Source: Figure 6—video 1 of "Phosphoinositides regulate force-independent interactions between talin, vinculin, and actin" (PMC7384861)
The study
The authors purify full-length human talin2 and vinculin, two focal adhesion proteins, and combine them with rabbit muscle actin and synthetic membranes, without cells or applied force, to test how their interactions are regulated.

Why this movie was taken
It belongs to the supported lipid bilayer experiments. Bilayers containing 5% PI(4,5)P2 were preincubated with talin2 for 15 min; actin, with or without vinculin, was then added under polymerizing conditions. Confocal side views (xz) show the bilayer edge-on with solution above. Three stacked panels (the caption says left, middle, right): talin2 only (top), talin2 with wild-type vinculin (middle), talin2 with vinculin2A (bottom; N773A,E775A, weakened head-tail autoinhibition). Green: actin (1 µM, 10% ATTO488). Blue: talin2 (half SNAP647-labelled, 1 µM total). Red: vinculin or vinculin2A (SNAP594, 1 µM). The lipid is unlabelled; the authors use the talin peak to locate the membrane. Printed clock 0 to 45 min; scale bars 5 µm.

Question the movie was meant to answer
Where do actin, talin2 and vinculin signals lie relative to the bilayer over time, and does this differ between the three conditions?

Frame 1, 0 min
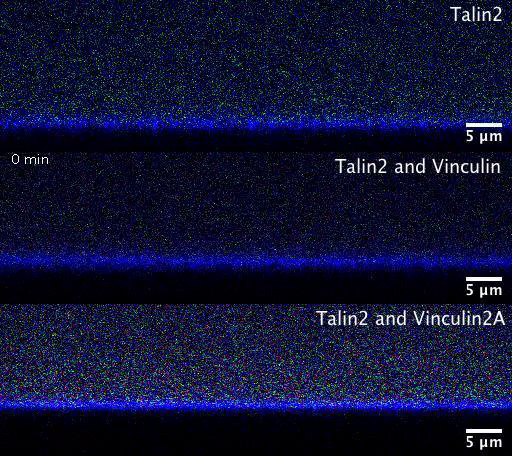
Talin and vinculin form part of the link between integrins and actin in focal adhesions, and here that link is rebuilt without integrins, cells or force. From other work, talin folds into an autoinhibited form; its FERM head binds PI(4,5)P2, which helps open it, and its rod carries binding sites for vinculin and actin. Vinculin's head binds talin and its tail binds actin, but head-tail contact masks these activities; the 2A mutations loosen that contact. The experiment asks whether membrane-bound talin2 can hold actin by itself, or needs vinculin, and whether vinculin must already be loosened to join it.

At 0 min, talin2 has already been recruited in all three conditions, forming a continuous layer along the bilayer after its preincubation, presumably through PI(4,5)P2. Actin is still dispersed in solution as fine speckle, with no resolved filaments or bundles, as expected for mostly monomers or very short filaments just after polymerization starts. Vinculin2A is likewise scattered through the solution, and wild-type vinculin is barely detectable there; neither forms a distinct layer on talin2. The speckle differs in strength between panels, but with equal stated concentrations this may reflect detection or display, so each condition is best judged against its own start.

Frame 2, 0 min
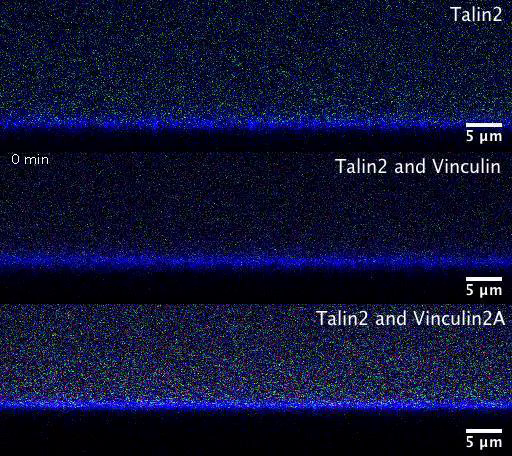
The system has not advanced: the clock still reads 0 min, and even the fine speckle of actin and vinculin2A in solution repeats. Freely diffusing molecules would give a new speckle pattern in a fresh scan, so this is almost certainly the same time point shown again. It therefore cannot show that the talin2 layer is stable or that actin is slow to polymerize. The starting state stands in all three conditions, with talin2 on the bilayer and no distinct layer of actin or vinculin on it.

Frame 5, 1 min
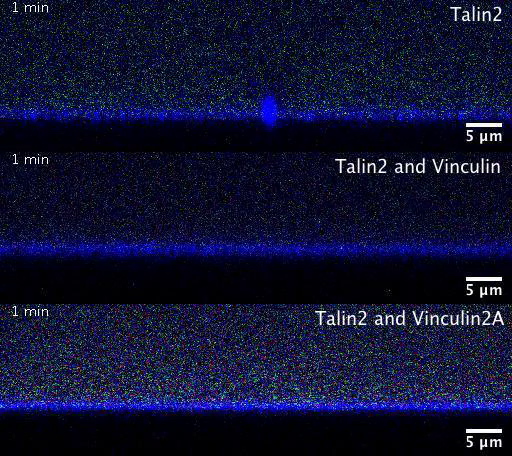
Talin2 stays bound to the bilayer in all three conditions, but after one minute it has not gathered actin into a distinct layer. The speckle in solution differs from 0 min, so this is a genuinely new scan, and the persisting talin2 layer now shows that binding survives at least the first minute with actin present. Actin is still dispersed, without resolved filaments. This is probably because 1 µM actin without added nucleators passes through a slow nucleation phase before filaments grow long enough to see. Vinculin2A also remains in solution without clear enrichment on talin2, and wild-type vinculin stays barely detectable.

In the talin2-only condition, a compact talin2-rich body now sits on the bilayer with no matching actin signal. It could be a talin2 aggregate or a talin2-coated lipid vesicle that settled there, or it was already present and drifted into the scanned plane. A single body is not evidence of organized talin2 assembly, and its height is probably exaggerated by axial blur.

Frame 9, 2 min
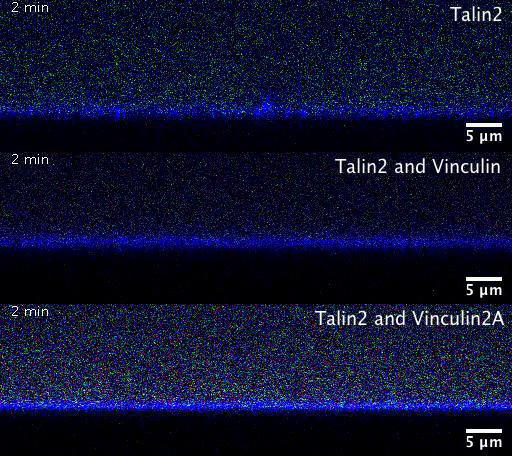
Talin2 still holds the bilayer in all three conditions at 2 min, and actin has not yet joined it as a distinct layer. Actin remains dispersed speckle with no resolved filaments, consistent with the slow nucleation suggested earlier. Vinculin2A shows no clear gain on talin2 over its 1 min level, and wild-type vinculin is still barely detectable. Loosening vinculin's head-tail contact has therefore not produced a visible difference so far, though sparse binding would be lost in this noise.

In the talin2-only condition, the compact talin2-rich body has mostly gone, leaving a faint, low cluster at about the same place. It probably detached or moved partly out of the scanned plane, and a small shift of the scan could do the same. Its loss within a minute argues against a firmly anchored assembly at this spot. The talin2 layer around it is unbroken but already about a quarter dimmer than at 0 min, against about a tenth with wild-type vinculin and almost nothing with vinculin2A. Some talin2 may therefore be leaving this membrane, although the focus is still settling in the first minutes.

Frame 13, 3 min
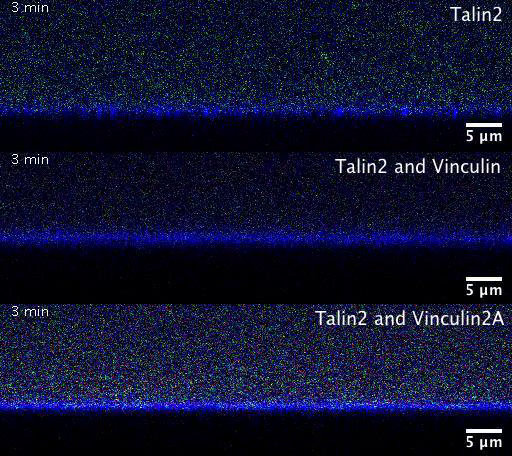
Talin2 remains on the bilayer in all three conditions at 3 min, and still neither actin nor vinculin has built up on it as a distinct layer. Vinculin2A stays spread through the solution above talin2, and wild-type vinculin is barely detectable, so the two vinculin conditions have not yet separated beyond their starting difference.

In the talin2-only condition, the remnant of the talin2-rich body is now gone, which supports a loosely attached particle that left the scanned plane. The talin2 layer there is still patchy, but its small bright spots lie in different places from a minute ago. They are probably small clusters that move or exchange, although a slight shift of the scan and detector noise could also rearrange them.

Actin in the same condition shows a faint knot of signal in solution, well away from talin2. It could be an early filament cluster drifting through, but one weak knot barely exceeds the speckle and does not establish polymerization.

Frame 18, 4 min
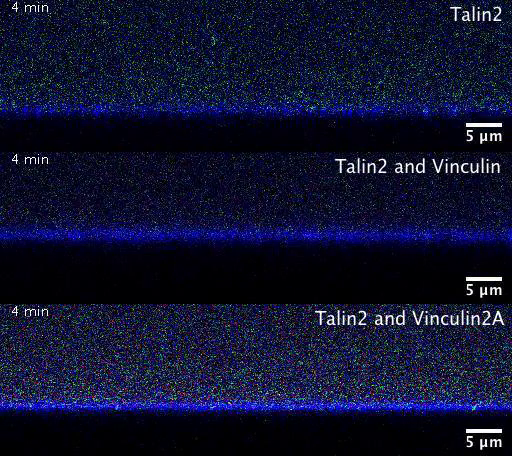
Actin now gives the first hints of assembling into structures large enough to stand out from the speckle. In the vinculin2A condition, a small compact actin spot lies on the talin2 layer toward one end of the scanned line, where there was none a minute ago. It could be a short filament or bundle caught by talin2 and vinculin2A together, but vinculin2A shows no clear matching spot, and a filament that merely landed there would look the same. The rest of the layer has no distinct actin coat.

With talin2 alone, actin forms a short, thin wisp in solution, well above the membrane. Together with the knot at 3 min, this makes early filaments drifting through the plane more likely, though the signal is still weak. A loose actin patch close above talin2 is not clearly attached to it. With wild-type vinculin, actin and vinculin remain dispersed over a persistent talin2 layer. Single spots cannot yet rank the conditions.

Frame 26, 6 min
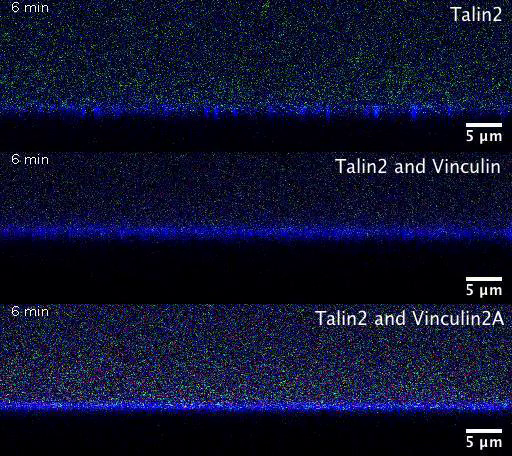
Actin is now assembling in solution, but talin2 is not yet holding it at the membrane. With talin2 alone, actin formed a clear, compact streak about 5 µm above the bilayer at 5 min, brighter than the earlier knot and wisp, and it had left the scanned plane by 6 min. Only faint, loose wisps remain in solution, so these are probably filaments or small bundles drifting freely. This strengthens the case for early polymerization.

In the vinculin2A condition, the actin spot seen on talin2 at 4 min was gone by 5 min. This favours a filament that landed briefly or moved out of plane over a stable capture site. Neither vinculin form shows a distinct layer on talin2.

The talin2-only layer is losing signal as well as becoming uneven: it has fallen by nearly 40% since 0 min, against about 10% in the other two conditions, and discrete bright clusters now stand out from dimmer stretches without gathering actin. Talin2 may be clustering while the rest detaches, though bleaching or a shift in focus could contribute. With either vinculin, the talin2 layer stays more even.

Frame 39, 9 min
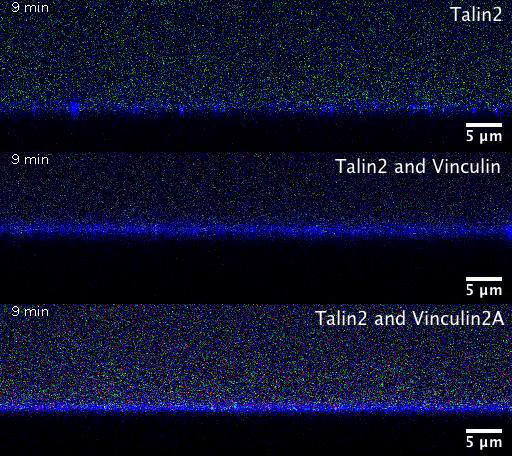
Actin is still assembling mostly in solution, and talin2 does not yet hold a continuous actin layer in any condition. With talin2 alone, a compact actin structure appeared about 8 µm above the bilayer at 7 min and was gone by 8 min, again as expected for a small filament cluster or bundle drifting through the plane.

The talin2-only layer has now lost about half its 0 min signal, while the layers with either vinculin keep about 85%. Several talin2 clusters in this condition kept their positions from 6 to 8 min, so they are probably fairly immobile on the bilayer rather than freely mobile as suggested at 3 min. By 9 min many have dimmed, while another, faint at 8 min, has become prominent. Local assembly or a shift in plane could explain this, but no actin gathers there.

In the vinculin2A condition, a few actin and vinculin2A specks now coincide with the talin2 layer. They may be the first co-recruitment, but remain close to noise. Wild-type vinculin shows no such hint over its persistent talin2 layer.

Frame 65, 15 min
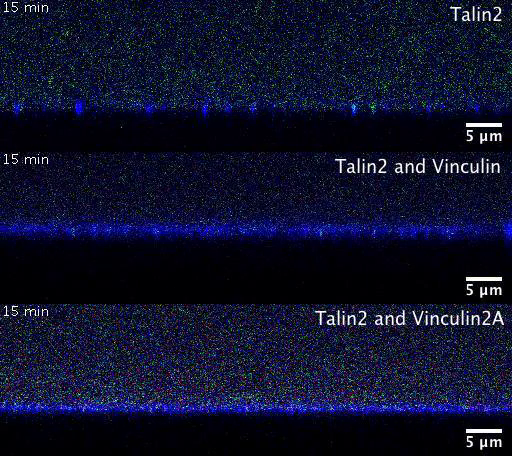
Actin filaments have grown enough to be caught in the scan repeatedly, and a few contacts with the membrane now last. With talin2 alone, loose actin wisps appear close above the bilayer at 11 min and a thin streak several micrometres long at 14 min, each gone a minute later, as expected for drifting filaments or small bundles.

One actin spot beside a talin2 cluster stays in place from 13 to 15 min, with actin also overlapping that cluster by 15 min. Talin2 may therefore hold occasional filaments without vinculin, although nonspecific trapping is possible. The cluster that became prominent at 9 min persists and others join it, while the layer as a whole is down to about a third of its 0 min signal, so talin2 is probably both aggregating and leaving the membrane; most clusters lack actin.

With wild-type vinculin, the talin2 layer keeps nearly 90% of its signal and develops small foci that stay in place. One carries faint actin from about 10 min and a few others gain it by 15 min, with no clear vinculin enrichment. With vinculin2A, at least one actin spot on talin2 probably stays near the same place from 11 min, the rest of the overlap being scattered, and there is no coat yet.

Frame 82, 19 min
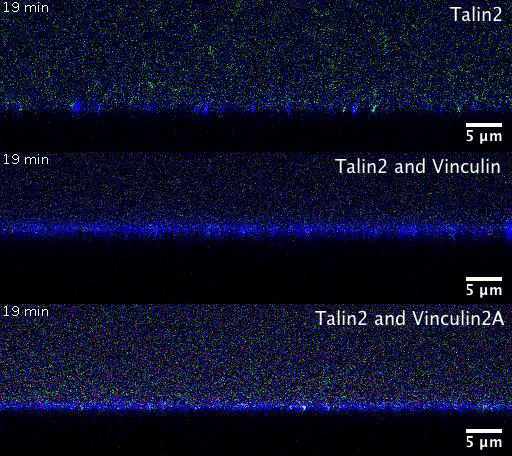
Actin is now being held at more membrane sites, but still as isolated spots. With talin2 alone, the actin spot noted at 13 to 15 min stays in place through 19 min, brightens by about 17 min and now partly overlaps talin2. Another actin spot appears at 18 min and remains, while wisps in solution are more frequent. Talin2 therefore probably can hold a few filaments without vinculin, although bilayer defects could also trap them. Its largest clusters persist and still mostly lack actin, so clustering alone does not make a capture site.

In the vinculin2A condition, a few actin spots on talin2 keep roughly the same positions from 17 to 19 min, some with vinculin2A signal, and a brighter one appears at 19 min. This supports early co-recruitment more than the scattered overlap did, but there is still no coat.

With wild-type vinculin, talin2 remains a continuous layer. The actin-bearing focus seen since 10 min has faded, so that contact was probably weak, but faint actin persists at other fixed talin2 foci. Vinculin shows no clear layer there.

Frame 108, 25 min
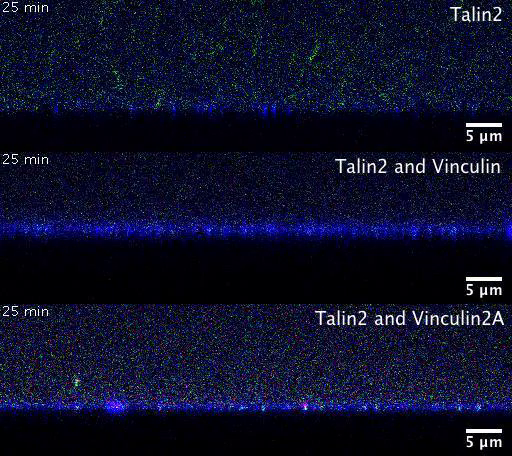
Vinculin2A is now joining talin2 at fixed membrane sites, the clearest separation of the conditions so far. At the bright actin spot seen at 19 min, vinculin2A and talin2 strengthen from about 21-22 min while the actin fades, recovering only in part by 25 min. Vinculin2A can therefore stay on talin2 when little actin is visible, as expected if its head holds talin2; in cells, opened vinculin binds full-length talin even when actin polymerization is blocked [PMC7039207]. About 26 µm away, a talin2-rich mound emerges at about 20 min and levels off by 25 min. Vinculin2A follows it from about 23 min, with little distinct actin, so talin2 came first. It may be a talin2-vinculin2A assembly, or a coated lipid deposit. An actin bundle crosses the solution at 22 min; from 23 min a compact structure lingers 3-4 µm above the bilayer, shifting about 2 µm sideways by 24 min, so it drifts slowly or is loosely tethered.

With talin2 alone, actin wisps become more frequent and longer, yet the earlier lasting actin spots have faded and talin2 is down to about a quarter of its 0 min signal. Those contacts were therefore weaker than they looked, unless the plane shifted.

With wild-type vinculin, talin2 keeps over 90% of its layer, with faint actin held at several fixed foci. Any vinculin there barely exceeds what spill-over from actin could give.

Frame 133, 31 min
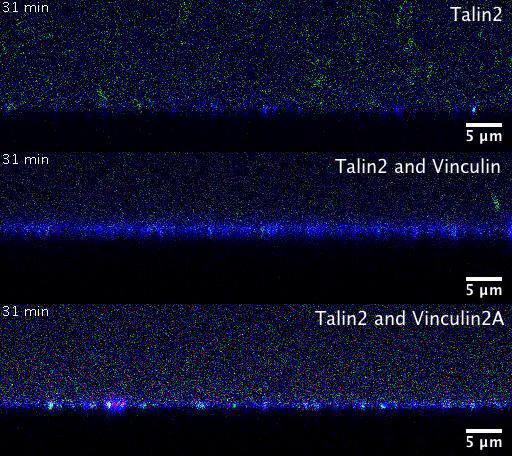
Actin reaches the vinculin2A-talin2 membrane in a burst: within about two minutes of 26 min the number of distinct actin spots along the line roughly doubles, though still as patches rather than a coat. A bright actin spot joins the talin2 layer at 26 min and stays through 31 min. The elevated structure about 3 µm to its side disappears at the same time, so it may have settled there, or drifted off. Also at 26 min, a bundle about 4 µm long lies flat on the layer, then resolves into separate spots by 28-29 min, perhaps because it turns out of the plane or is pulled apart. The talin2-rich mound reaches its full vinculin2A level by about 27 min, and actin collects at its edge from 28 min, probably because vinculin2A's exposed tail binds filaments. At the site from 19-25 min, vinculin2A drops by about half while actin persists. Many actin spots show little vinculin2A beyond spill-over, so co-recruitment is clear only at some.

With talin2 alone, actin builds up at one talin2 focus from about 28 min and remains, while most filaments still drift past, so talin2 probably holds few by itself.

With wild-type vinculin, actin shows its clearest streak yet, about 4 µm above talin2. Faint actin also persists at about five fixed talin2 foci, so weak capture proceeds here, with little or no added vinculin.

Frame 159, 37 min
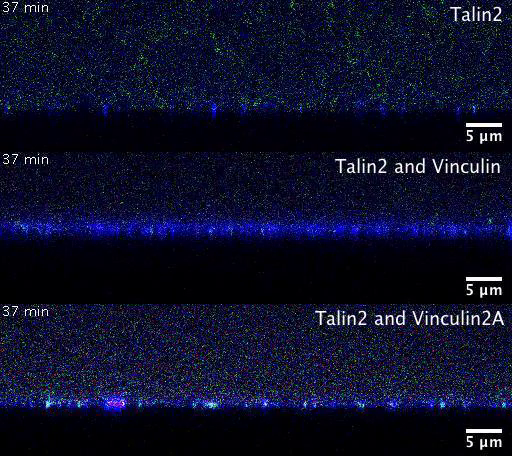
Vinculin2A, talin2 and actin now meet at several sites for minutes, the most extensive membrane assembly among the conditions, with about twice as many distinct actin spots as with wild-type vinculin. The spots last but not all are anchored: some hold position, while others slide slowly along the layer, one by about 2 µm since 31 min, and in different directions while the mound stays put. This is not stage drift; filaments probably turn, grow or glide where they cross the plane, or their attachments move in the lipid. The sliding patch brightens to a high level by 35 min, probably as filaments are added or bundled. Another spot gains talin2, actin and strong vinculin2A, peaks at 36 min and weakens by 37 min, so the sites still exchange material. The mound keeps its vinculin2A while actin at its edge falls to about half by 36 min. Abundant vinculin2A therefore does not guarantee actin retention, which weakens my earlier explanation for that contact; its tails may be occupied or inaccessible there.

With talin2 alone, the actin-bearing focus from 28 min remains, while wisps keep changing in solution. With wild-type vinculin, one actin structure passes about 5 µm above talin2 at 35 min and is gone at 36 min. Another, near the end of the scanned line, stays over about the same place from 31 to 34 min, and actin sits on the layer below it by 37 min, so it is probably tethered. Faint actin has also slowly built up at fixed talin2 foci. Capture is thus weak rather than absent, consistent with most vinculin staying autoinhibited.

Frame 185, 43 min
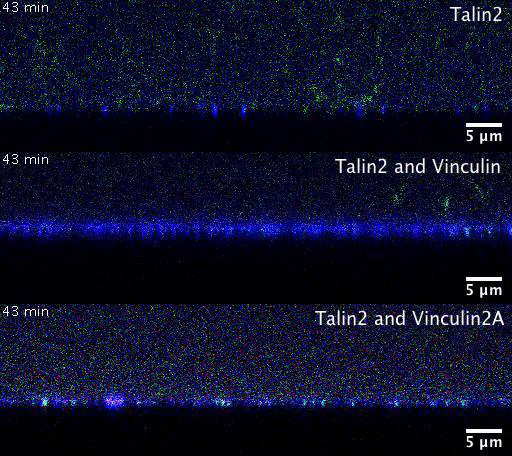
A large actin bundle now reaches talin2 with wild-type vinculin, but this contact is local and recruits little visible vinculin. A bright bundle about 5 µm above the bilayer at 38 min reaches the talin2 layer at 39 min. From 40 to 43 min, an actin spot stays on talin2 about 3 µm to the side, while actin above keeps nearly the same lateral position. The bundle is therefore probably tethered, perhaps out of plane, and talin2 alone could provide the anchor. This strengthens the view that capture in this condition is weak rather than absent.

With vinculin2A, many actin spots remain on talin2. The sliding patch stays bright until about 41 min and then breaks into dimmer spots, so these sites keep remodelling. The mound holds both talin2 and vinculin2A at a steady level, so it is a stable deposit in its bulk even while actin at its edge comes and goes.

With talin2 alone, several clusters stay fixed but gather little actin. Clearer filaments appear in solution at 42 min, and a loose mesh lies just above the membrane at 43 min, perhaps only briefly tethered.

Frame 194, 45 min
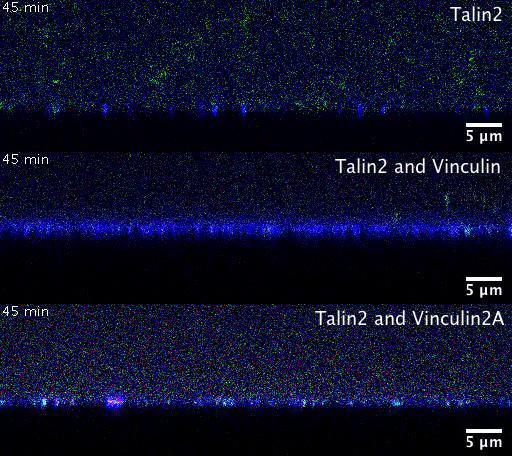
Vinculin2A, talin2 and actin finish the movie held together at scattered sites along the bilayer, still remodelling and never a continuous coat. Several actin spots keep their positions from 43 to 45 min, while some smaller ones dim. The talin2-rich mound keeps both talin2 and vinculin2A at a steady level, with some actin again at its edge. The talin2 layer around these sites has fallen to about half its 0 min signal.

With wild-type vinculin, one actin structure stays 3-4 µm above the same place on talin2 and the actin spot on the layer persists, which supports tethering. A second structure sinks from about 4 µm to about 2 µm above talin2 by 44 min. The talin2 layer here is now about 20% brighter than at 0 min, so talin2 has gone on binding or has been held better. Vinculin itself still forms no distinct layer.

With talin2 alone, the loose mesh near the membrane disperses by 44 min, so its contact was brief. Talin2 clusters stay fixed while filaments keep drifting above them, but the layer is down to about 15% of its 0 min signal, leaving little talin2 to capture actin. Overall, loosened vinculin probably makes capture more frequent and longer-lasting, although talin2 can hold occasional filaments without visible vinculin.

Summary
Talin2 links PI(4,5)P2 membrane to actin, and vinculin can strengthen that link once its head-tail contact is loosened. Talin2 was on every bilayer at 0 min, while actin began as dispersed speckle. From about 4-5 min actin formed structures large enough to resolve, mostly drifting in solution.

With talin2 alone, wisps became frequent but lasting membrane contacts were few, such as the spot from 13 to about 20 min and the focus from about 28 min. The talin2 layer lost half its signal by 9 min and about 85% by 45 min, leaving fixed clusters.

With wild-type vinculin, talin2 stayed continuous and ended about 20% brighter. Faint actin collected at about five fixed foci from 10-15 min, and bundles made contact from 37-39 min.

With vinculin2A, a few actin spots lasted from 11-19 min. A talin2-rich mound formed from about 20 min and gained vinculin2A from about 23 min. At about 26-28 min the number of actin spots roughly doubled to about a dozen; some then held still and others slid a few micrometres along the layer until 45 min. Vinculin2A probably stabilizes capture through its exposed tail.

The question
Partly answered. Talin2 marks the bilayer throughout, but fades to scattered clusters when alone. Actin lies mainly in solution with talin2 alone, with occasional contacts. With wild-type vinculin, actin is sparse in solution and faint on talin2, at fixed foci. Vinculin forms no distinct layer there, but weak recruitment cannot be excluded, because a companion three-dimensional view taken after 45 min shows some signal in the vinculin channel over the talin2 layer. With vinculin2A, no coat exists at 0-3 min and only weak specks at 9 min, but actin gathers on talin2 in patches by 28 min and remains to 45 min. Strong vinculin2A is clear at the mound and at two spots (22-25 min and 36 min); at many other actin spots it barely exceeds spill-over, which the vinculin-free panel also shows. The conditions therefore differ, most clearly from 26-28 min. One field per condition, noise and unequal background signal prevent measuring how much is bound, and overlap at this resolution cannot prove a three-protein complex.

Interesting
1. Talin2 is retained very differently: about 15% of the 0 min layer signal remains at 45 min when alone, about half with vinculin2A and about 120% with wild-type vinculin. Weak vinculin binding might stabilize talin2, or talin2 might detach and cluster without it. Confidence in the pattern is high for these fields, in the cause low, because bleaching, illumination and bilayer quality may differ. Test: repeat bilayers with labelled lipid and matched exposure, with and without actin, and use FRAP.

2. Vinculin2A-rich and actin-rich sites only partly coincide. The mound gains talin2 first and vinculin2A about three minutes later, yet holds actin only at its edge, and one spot gained vinculin2A while its actin faded. Tails there may be occupied, perhaps by lipid, or the mound may be a lipid deposit. Confidence is low, from two examples. Test: label lipid, omit actin and use a tail mutant deficient in lipid binding.

3. Drifting actin wisps are common with talin2 alone but scarce with either vinculin. With vinculin2A, bundling and capture could explain this. With wild-type vinculin, the study's TIRF movie without this bilayer shows many filaments, so unequal detection is more likely. Confidence is low. Test: matched imaging plus pyrene-actin and sedimentation assays.

